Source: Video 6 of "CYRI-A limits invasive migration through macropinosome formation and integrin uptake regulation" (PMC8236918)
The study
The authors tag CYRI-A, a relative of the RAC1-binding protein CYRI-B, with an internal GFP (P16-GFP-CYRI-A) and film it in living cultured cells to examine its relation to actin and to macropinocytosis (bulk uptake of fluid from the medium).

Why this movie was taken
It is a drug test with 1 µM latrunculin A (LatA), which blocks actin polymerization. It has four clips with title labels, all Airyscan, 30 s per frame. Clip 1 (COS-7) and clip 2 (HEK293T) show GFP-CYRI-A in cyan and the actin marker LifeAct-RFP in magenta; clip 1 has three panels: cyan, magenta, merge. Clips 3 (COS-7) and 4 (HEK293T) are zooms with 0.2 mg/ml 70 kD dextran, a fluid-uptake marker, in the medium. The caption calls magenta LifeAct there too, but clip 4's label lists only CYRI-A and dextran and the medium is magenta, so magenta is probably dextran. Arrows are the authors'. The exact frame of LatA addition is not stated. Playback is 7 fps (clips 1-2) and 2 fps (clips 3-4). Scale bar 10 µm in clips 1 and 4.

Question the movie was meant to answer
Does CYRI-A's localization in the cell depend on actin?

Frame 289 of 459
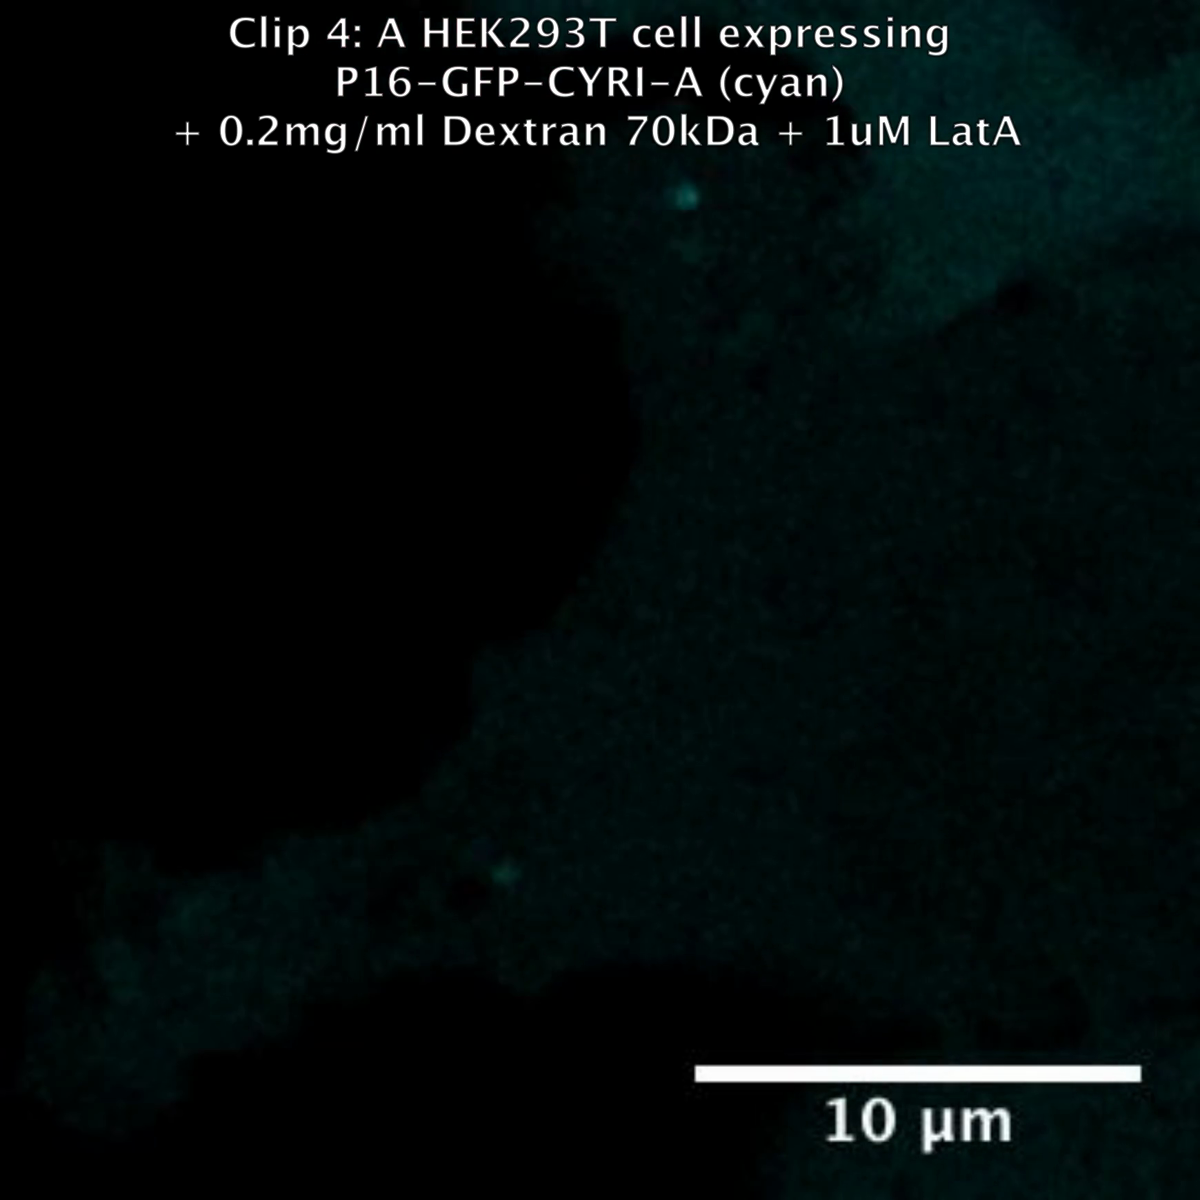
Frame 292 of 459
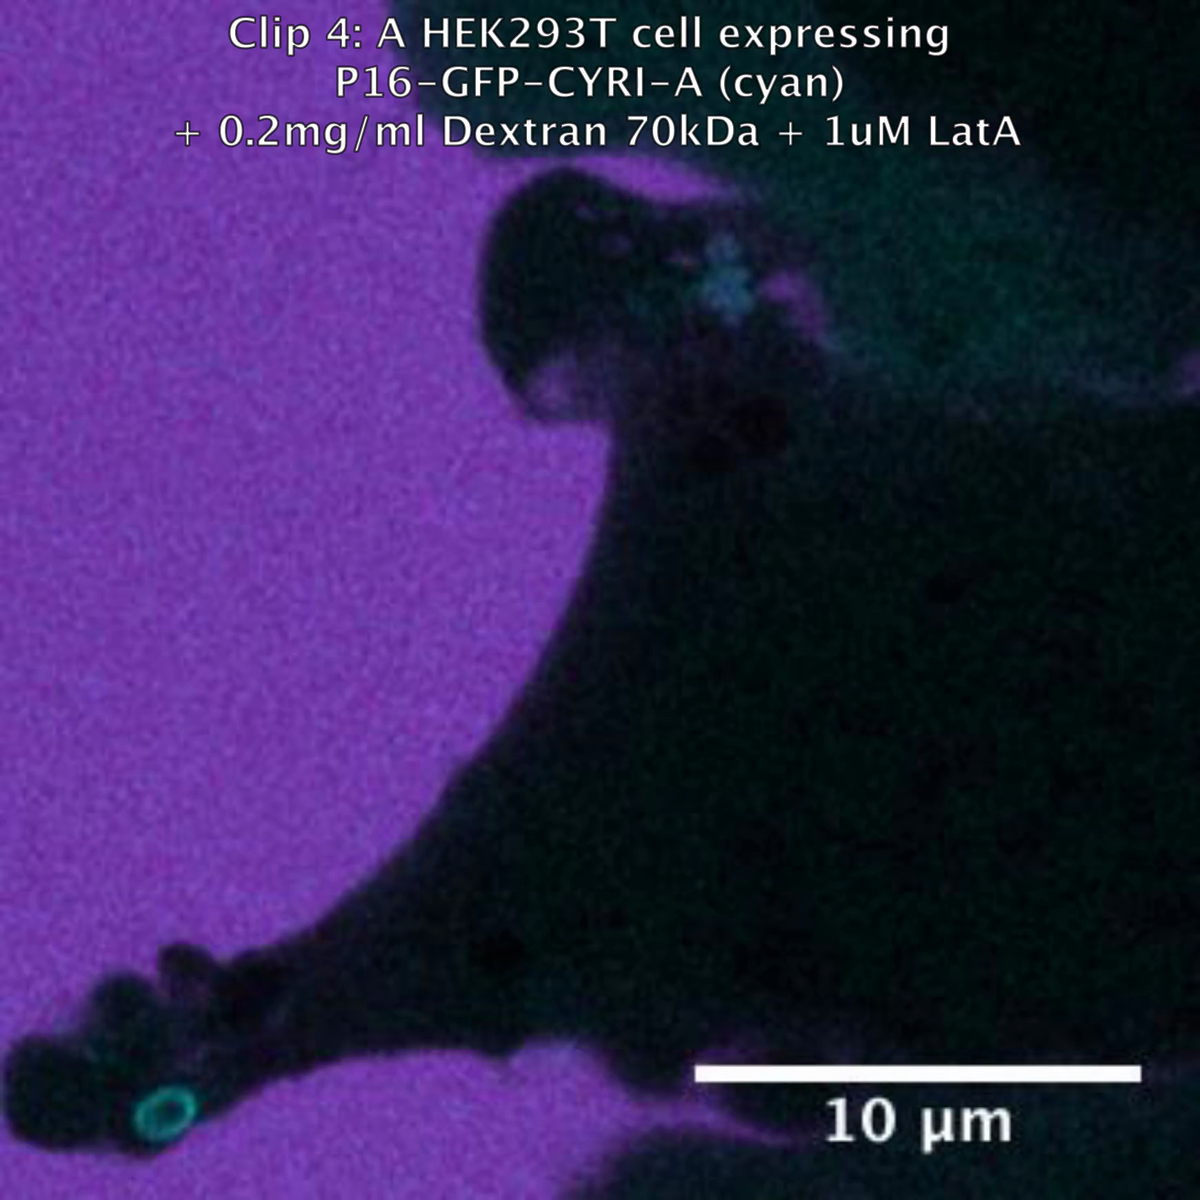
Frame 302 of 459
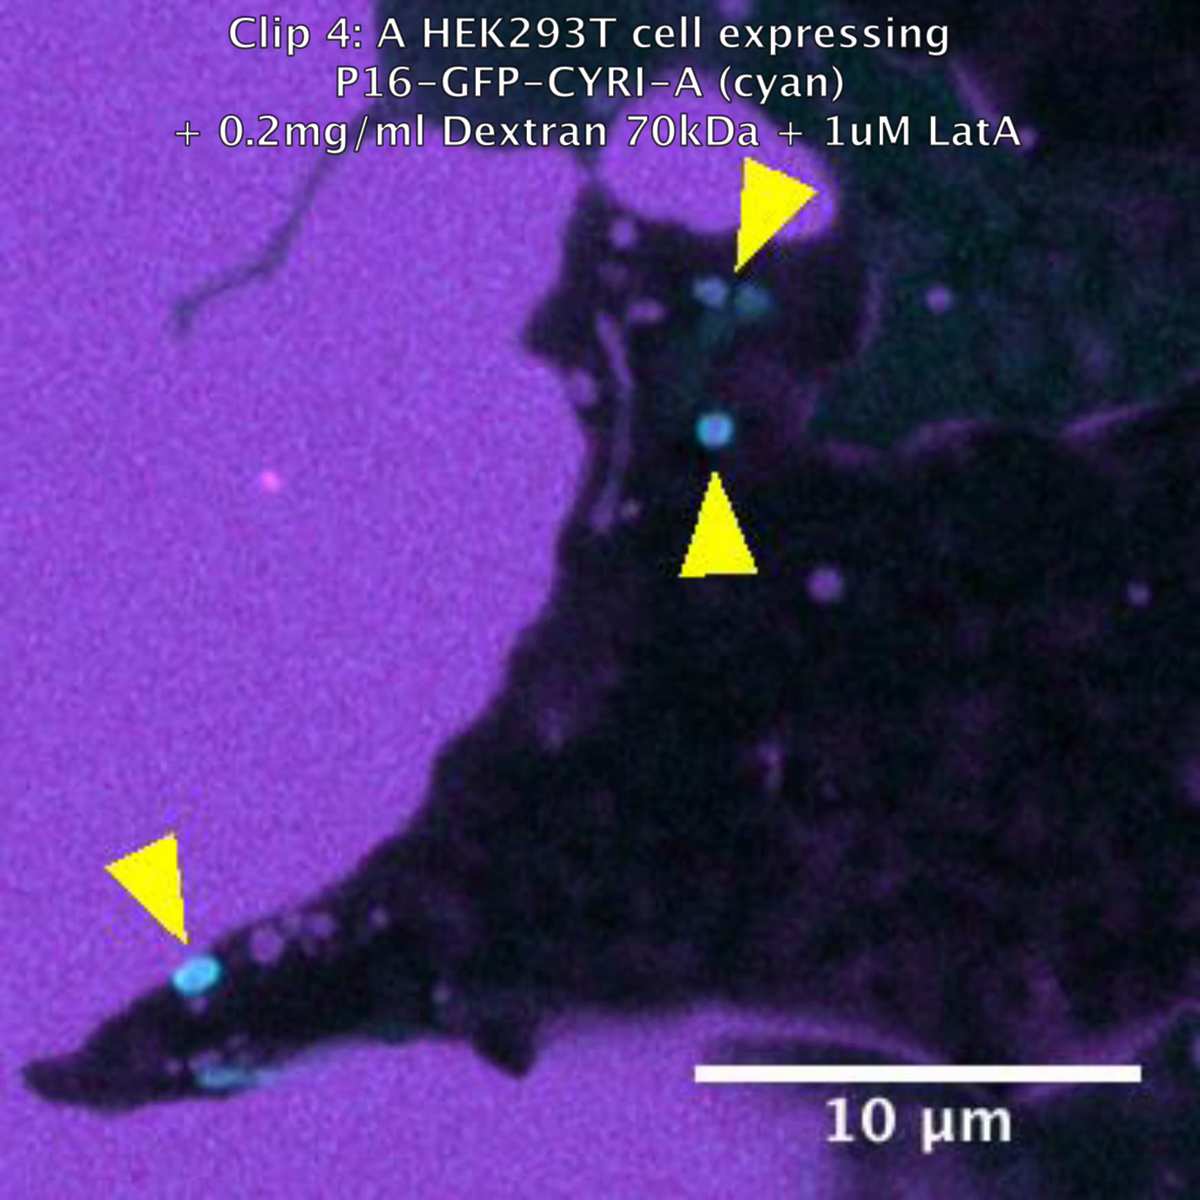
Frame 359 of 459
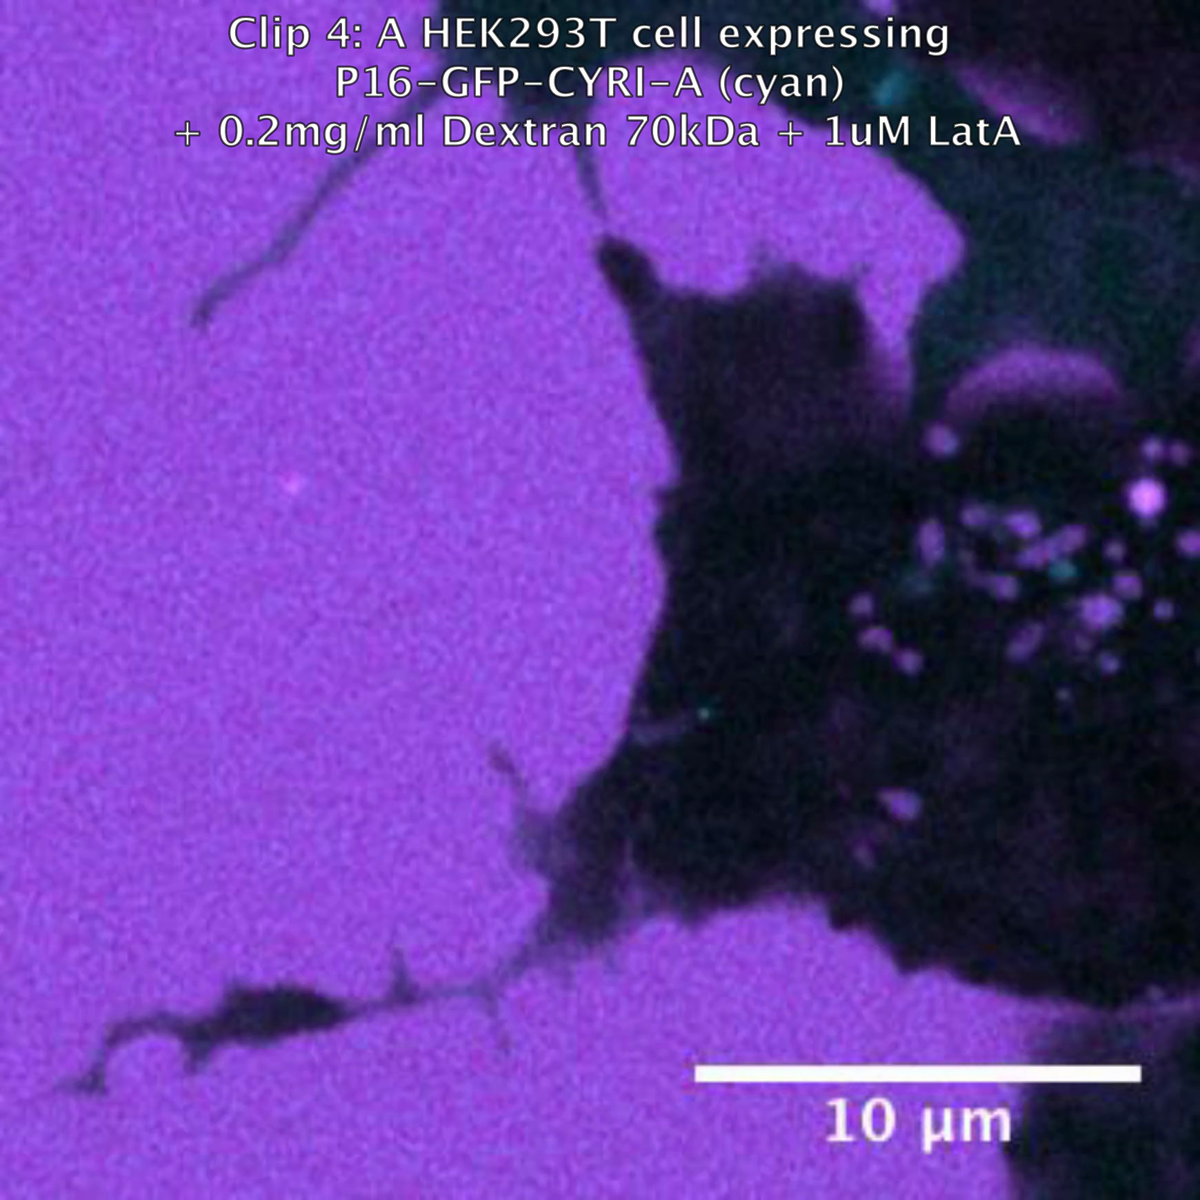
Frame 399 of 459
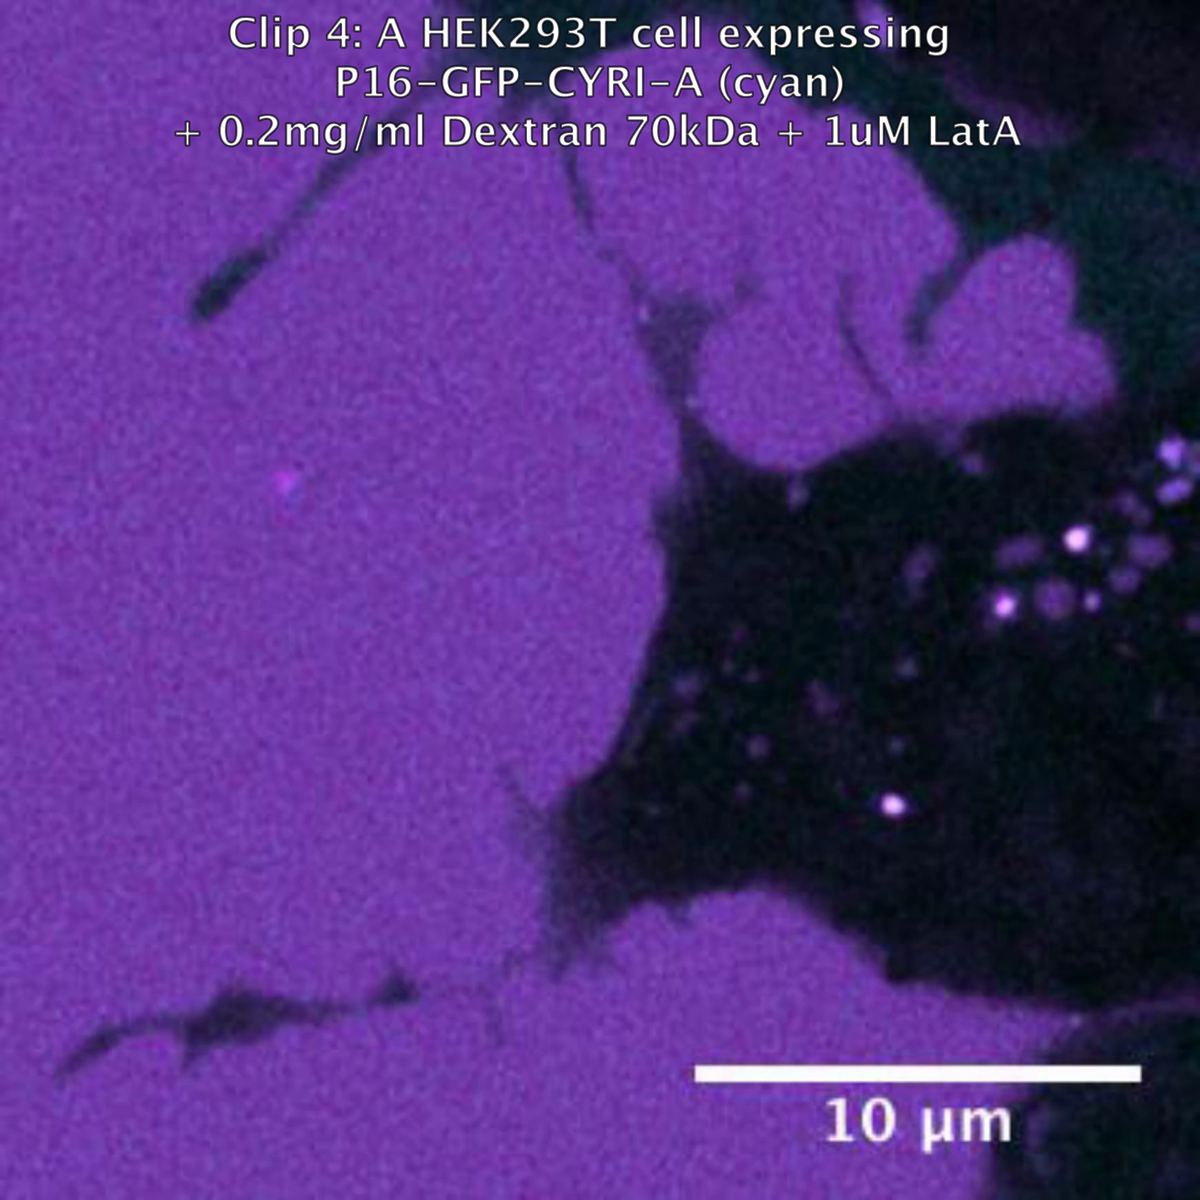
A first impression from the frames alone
Dextran vesicles form and gather inside the cell in the presumed presence of LatA. Seen: few internal dextran bodies exist when dextran first appears. Bodies then appear in the extensions, next as scattered vesicles near the margin, and finally as a cluster of many vesicles far from the open edge. Known: classical macropinocytosis needs actin-built ruffles. Inference: uptake may proceed by folding of slack membrane and actin-independent scission, with microtubule transport inward. The actin state is not labelled and some vesicles could have closed before actin was lost.

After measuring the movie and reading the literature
Fluid-filled vesicles still form after adding latrunculin
In one human cell, dye-filled vesicles appeared near the edge soon after a fluid dye arrived in a film of treatment with an actin-blocking drug, and later lay deeper inside; the source paper already reports such uptake, and this clip cannot show that it happened without actin.

The tests that would settle the claim are missing: this clip has no actin channel, no marked moment of LatA addition and no surface quench, and it shows one cell. Actin-independent uptake therefore cannot be judged here.

What is seen is mostly what the first reader described. Before dextran, CYRI-A structures appear repeatedly in two extensions (18 detections in 11 acquisitions). Dextran fills the medium between frames 291 and 292. Few dextran bodies exist in the first acquisition (6), 33 in the fourth. They lie nearer the edge than chance at frames 296 and 303, and deeper than chance at frames such as 320 and 353; frame 343 and most late frames are at chance, as the upper margin retracts. Tubules several µm long run from the upper arm into the cell. The final 'cluster' is a loose collection: nearest-neighbour spacing was below the random 5th percentile at 0 of 49 time points.

I first read the counts as a burst that stops. A threshold check weakened this. The rise is there at every threshold, but levelling comes after 3-5 acquisitions at the loosest and 7-13 at the strictest. Nor do CYRI-A detections clearly fall. Two late episodes, at 363 and 373-376, show CYRI-A around dextran-filled bodies, at least 21 acquisitions after dextran; two more, at 423-426 and 453-456, have weaker dextran. As CYRI-A lasts about 50 s on untreated cups, these may be newly formed vesicles, though recruitment to older ones is not excluded.

In clip 2, a different HEK293T field, the LifeAct edge signal falls to the interior level over four acquisitions. If LatA arrived with dextran in clip 4, collapse and early uptake overlap, so residual actin-driven uptake is my leading account at about 50%, with continued formation from slack membrane at about 25%. An undrugged field in Video 2 has a similar order of dextran bodies, but exposure differs. Brightness cannot date closure because the whole field fades, and the interval is contradictory, 30 s against 9 s.

The paper already states that LatA-treated cells still show large dextran-positive cups/vesicles, citing this clip; Fig. 5 plots CYRI-A lifetime instead. Related work shows a brief uptake rise after tension release and, against the idea, strong loss of macropinocytosis-like uptake when cytochalasin is given first. Left as new is one cell's time course. Folding, actin-independent scission and microtubule transport remain untested.

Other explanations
1) Continued actin-independent uptake from slack membrane as the main source, about 25%. For: late CYRI-A/dextran bodies, slow rise at strict threshold, dextran tubules, and a fluid-uptake burst after tension drop in another system (PMC6181995). Against: no actin loss shown in this cell; cytochalasin pre-treatment strongly cut a macropinocytosis-like uptake in HeLa (PMC3466139). Scission mechanism untested.
2) Some bodies are folds or tubules still open to the medium, about 15%. For: tubules touch the margin; median body/medium ratio stays near 0.5 as medium fades. Against: bodies 4-5 µm from the margin and some brighter than medium. The fade is field-wide (a fixed speck keeps 1.07-1.13 of medium), so the ratio does not decide.
3) Focus or field change, about 5%. For: cell shape and plane change between 290 and 296; clip 2's GFP-dark spots jump from 14 (frame 63) to 45 (frame 70) and may be mitochondria or plane change. Against: filling with dextran must be new after 292.
Other or mixed, about 5%. Microtubule transport is untested; individual vesicles were not tracked and cell-body drift was not separated.

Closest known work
Nearest: PMC8236918 (opened, source): the same clip and the statement that large dextran cups/vesicles persist under LatA. Left as new: only a single-cell count and depth time course, with no new mechanism.
PMC6181995 (passages read): fluid uptake rises after strain release and is gone by 90 s (dynamin-independent CG pathway); differs in trigger, 10 kD dextran, no LatA.
PMC10787898 (passages read): HeLa de-adhesion lowers tension, giving pits and passive cholesterol-dependent tubules, Cyto D included; no large dextran vesicles in passages read.
PMC3466139 (passages read): CytD pre-treatment strongly reduces ricinB:QD uptake in HeLa; a result against actin-free uptake.
PMC8590015 (passages read): LatB leaves Phafin2ΔC localization intact; no uptake test in passages read.
PMC11219039, PMC10212538 (word search, no match).

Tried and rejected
Sharp burst-then-stop: my first reading, weakened because plateau time depends on threshold. A clear fall in CYRI-A events after LatA: not robust, since detections per acquisition were 1.6 before, 2.2 just after, then 0.9, 1.4 and 1.4. Dating closure by brightness: fade is field-wide. Clip 3 count: unstable. GFP-dark spots in clip 2 as new vesicles: ambiguous with mitochondria or focus. Tight clustering: no support, 0 of 49 time points.

